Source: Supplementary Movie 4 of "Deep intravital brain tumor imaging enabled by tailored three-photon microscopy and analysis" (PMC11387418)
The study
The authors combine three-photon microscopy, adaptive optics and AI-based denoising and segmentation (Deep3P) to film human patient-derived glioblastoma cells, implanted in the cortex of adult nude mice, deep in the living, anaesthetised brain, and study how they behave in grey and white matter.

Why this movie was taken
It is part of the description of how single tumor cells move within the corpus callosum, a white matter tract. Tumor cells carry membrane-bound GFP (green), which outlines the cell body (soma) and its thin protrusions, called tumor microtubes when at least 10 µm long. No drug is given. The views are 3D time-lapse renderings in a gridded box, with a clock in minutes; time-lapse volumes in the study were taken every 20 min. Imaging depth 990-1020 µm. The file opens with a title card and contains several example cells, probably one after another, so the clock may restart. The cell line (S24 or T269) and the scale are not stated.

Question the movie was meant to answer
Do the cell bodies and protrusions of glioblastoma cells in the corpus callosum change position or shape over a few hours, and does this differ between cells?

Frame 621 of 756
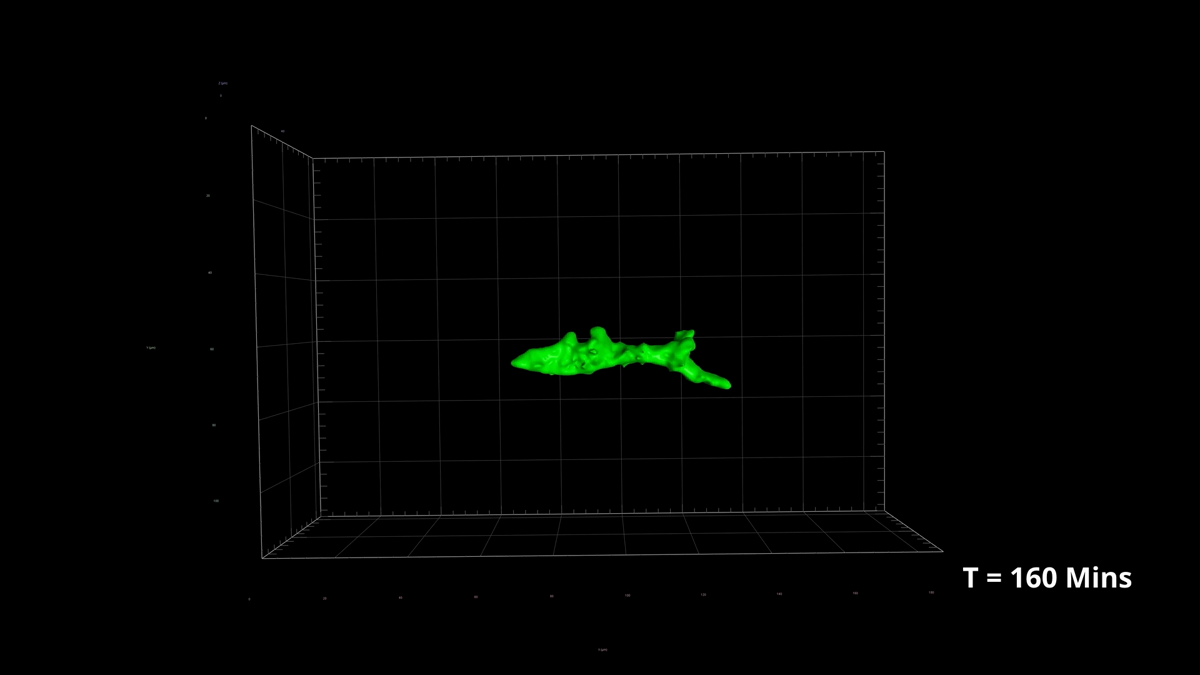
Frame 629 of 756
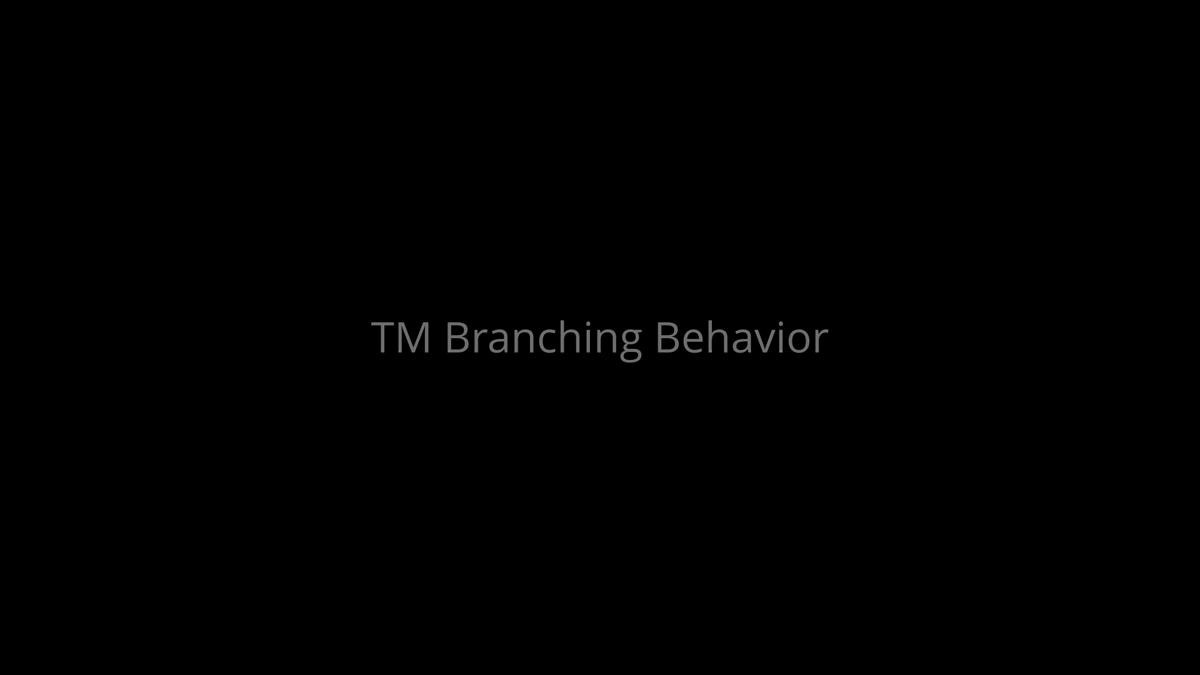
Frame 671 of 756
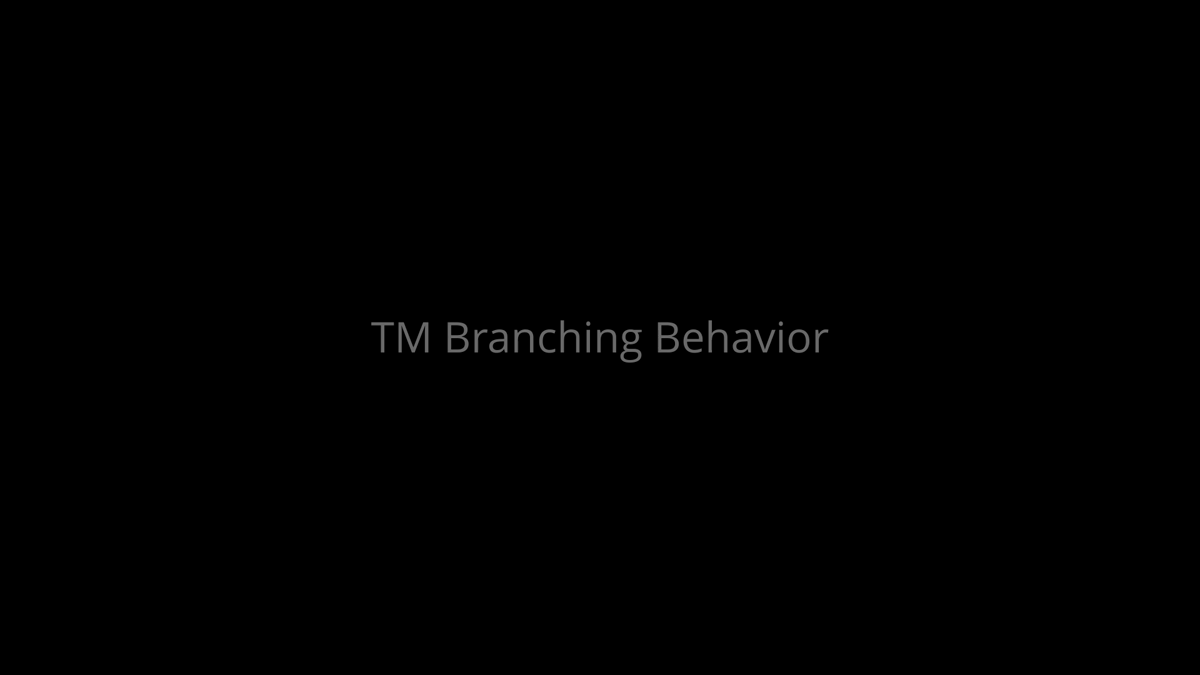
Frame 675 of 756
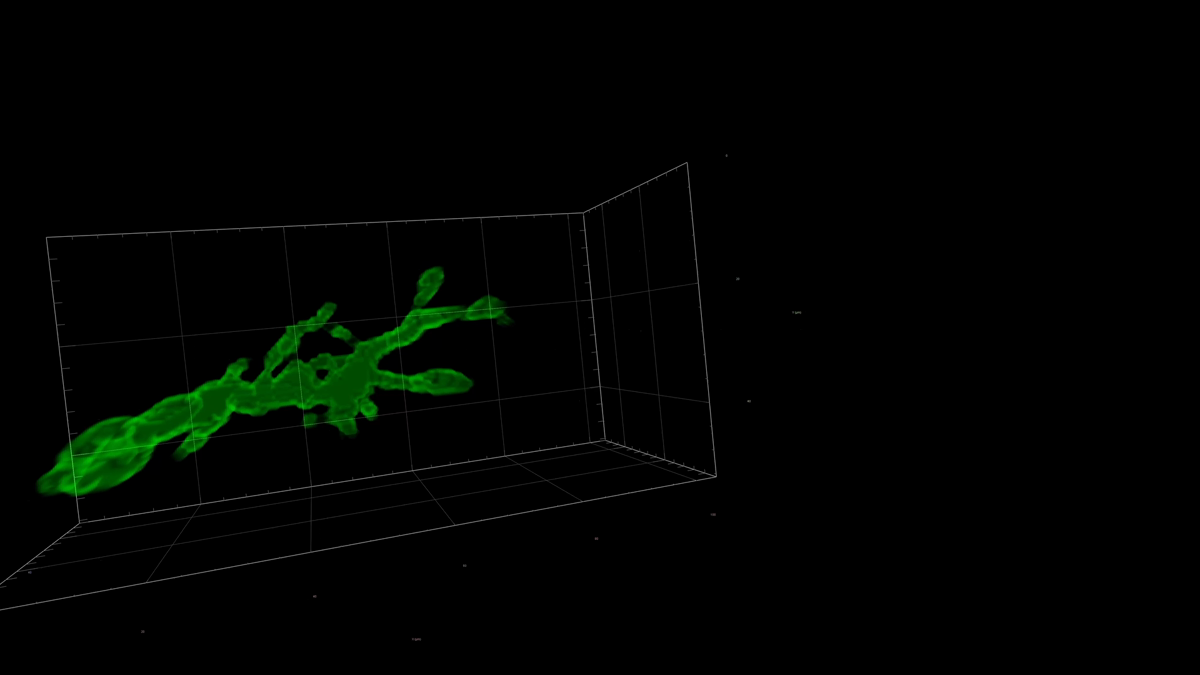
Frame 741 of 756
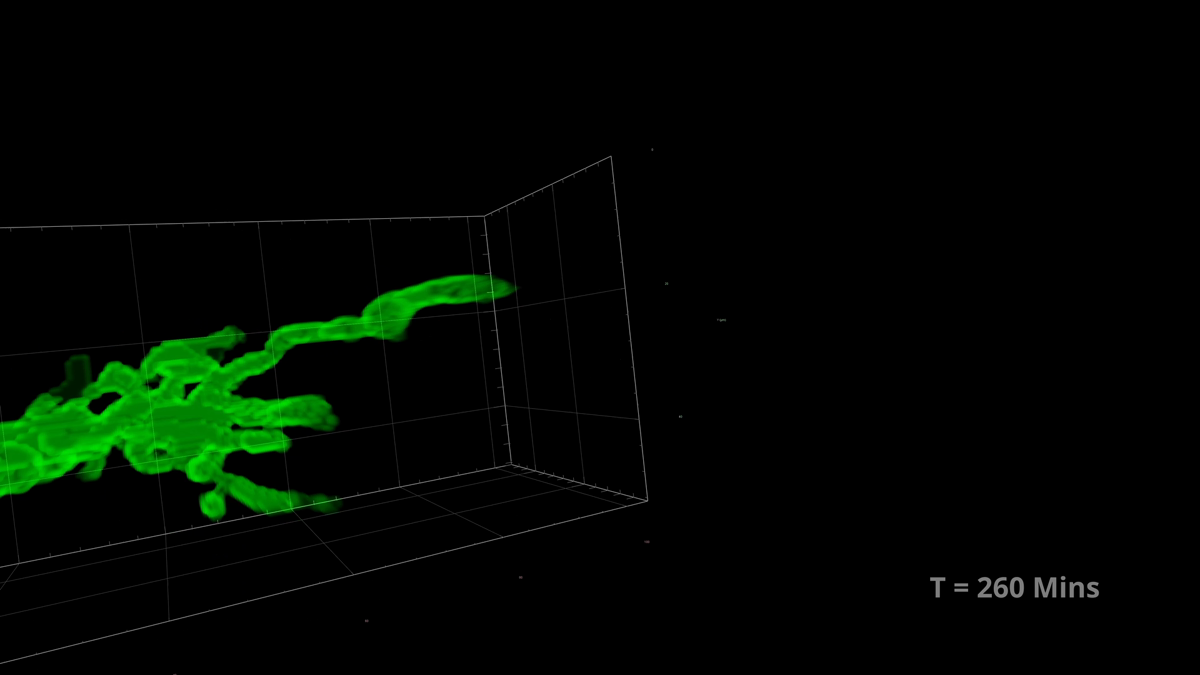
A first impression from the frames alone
Flared tip pauses like a growth cone, then sends out a thinner process and leaves a persistent swelling at the pause site. Seen: at 20 min the upper microtube ends in a broad flare. By 160 min a new process extends beyond it at an offset, and a thickened kink remains where the flare stood; the kink is still there at 260 min. Established: in developing axons, including cortical axons, growth cones enlarge when they pause, and pause sites can leave remnants that later sprout side branches. Inference: the microtube may record its pauses as swellings, so future branch points would be set by where the tip hesitated. Unlabelled fibres or vessels may cause the pause. This is more specific than generic branching and is not described in the background.

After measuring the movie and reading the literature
Brain tumour feeler forks, one arm continues
In one brain tumour cell, a thin feeler made little headway for about 100 minutes while its tip broadened into two lobes; one lobe then grew on and the other stayed as a flickering stub, so the lasting bend looks like an old fork rather than a proven record of a pause.

First, what could not be shown. Raw volumes, faster sampling and cytoskeletal markers are not available, so the cause of the slow phase and any growth-cone machinery are untested. The one test that could be run, tip width against advance, found no relation in either of two microtubes, though it is weak.

What is seen: in the fourth cell the upper forward tip makes little headway at first, wavering between 319 and 343 px from 0 to 100 min, then reaching 412 px by 160 min and about 435-440 px at the end. Correcting for apparent body drift turns the pause into a slow creep of about 37 px. During this phase the tip is about 2 to 2.6 times as wide as the shaft.

Volume by volume, the flare is a fan only at 20 min. At 40 min it is a T, and at 60 and 100 min two lobes. The upper lobe becomes the later shaft; the lower remains as a stub. The kink is best read as an old fork. The new process is thinner than the flare but no thinner than the old shaft.

Does the swelling record a pause? Node/shaft is 1.6-2.2 late, against 1.5 at the start, and bend and stub inflate it; the stub flickers from 9 to 643 px. Brightness jumps at 120 min and volumes shift by up to 13 px. No new branch matured at this node by 260 min.

Counts: the full sequence is in 1 of 4 cells, a forked tip in 2 of 4. The branching-migration cell forks at 40 min and re-extends a shrunken prong at 140 min, but it was advancing before the fork, and in Fig. 6c that prong is a separate fragment at 0 min. The locomotion cell is ambiguous. The two other movies opened cannot test the point.

The paper already presents this clip as branching and scores branching as a category. The nearest known result is tip splitting in migrating interneurons; paused growth cones that resume by branching are also known, as is the growth-cone likeness of microtubes.

Verdict: probably a real fork in one microtube, a modest new example of a known kind. Raw volumes at 2-5 min intervals, with fibres and vessels shown and many tips counted, would decide.

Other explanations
1. PAUSE-MARKED SWELLING THAT LATER SPROUTS (the first reader's view), about 10% as stated. For: broad tip during the slow phase and a node afterwards. Against: upper-microtube tip width does not predict the next step (Spearman -0.04 and -0.17, n = 13; -0.06, -0.27, -0.09 at lags 1-3 and +0.25 smoothed). The middle microtube gives 0.23 and 0.07. These tests are weak (coarse, jittery), so they do not refute it. In this microtube, 0 of 1 node produced a new mature branch by 260 min: the outgrowth is a lobe already present in the slow phase. The re-extension of a prong in the branching-migration cell is in its favour but is one event.

2. OBSTACLE OR FIBRE DEFLECTION as main cause, about 10%. No vessel or fibre channel is shown here, so it cannot be tested; it is compatible with splitting.

3. RENDERING OR SEGMENTATION ARTEFACT, about 15% for the fork-and-stub pattern. Renders were made in Arivis and figure panels use probability maps; joins and stubs may depend on threshold. For: stub flicker, brightness jump, registration jumps, and the node reading that falls below the shaft at 60 min at the 0.5 threshold (12 vs 18 px). Against: the lobes recur over many volumes and every other reading at 0.25 and 0.5 leaves the node wider than the shaft.

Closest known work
NEAREST: PMC7642122 (opened). Migrating cortical interneurons; a growth-cone split is defined as a bifurcation from the leading-process tip, 1.83 splits per h in controls. Same: tip splitting in a migrating cell. Different: normal neurons in coculture, faster. Left as new: one example of such a fork, with an intermittent leftover stub, in a glioblastoma microtube in white matter.

PMC3549987 (opened): zebrafish motor axons branch first by growth-cone bifurcation. Different: axons, lasting branches.

PMC4870373 (opened): large Aplysia growth cones pause and can leave the pause by branching; a simple size-speed relation held for large, not small, cones. Different: snail neurons on a flat substrate.

PMC9723066 (opened): review; invasive-front microtubes resemble axonal growth cones and branch in a neuronal-like way.

PMC12916726 (opened): discussion repeats that invasive microtube tips resemble growth cones.

PMC11387418 (source, opened): branching scored as a category.

From memory, not opened: cortical axon studies in which paused growth cones leave remnants that sprout side branches; my search did not return one.

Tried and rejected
Width against next, previous and absolute step for two microtubes: no clear relation (strongest: middle-tip median width vs absolute step, rho 0.54, p = 0.056, opposite in sense to a pause flare and one of many tests). Lagged and smoothed tests null. No positive control for the correlation exists in the movie; the width measure does detect the visible flare (30 to 67 px from 0 to 40 min). Column widths were replaced by inscribed diameters because the new shaft is oblique. Conversion to micrometres rejected: box labels illegible. Drift correction from the cell body weakens the "stall" to a creep and was kept as evidence against. The locomotion cell is not counted as a repeat because its body reaches the site; the branching-migration cell is counted for the fork only, not for the stall.

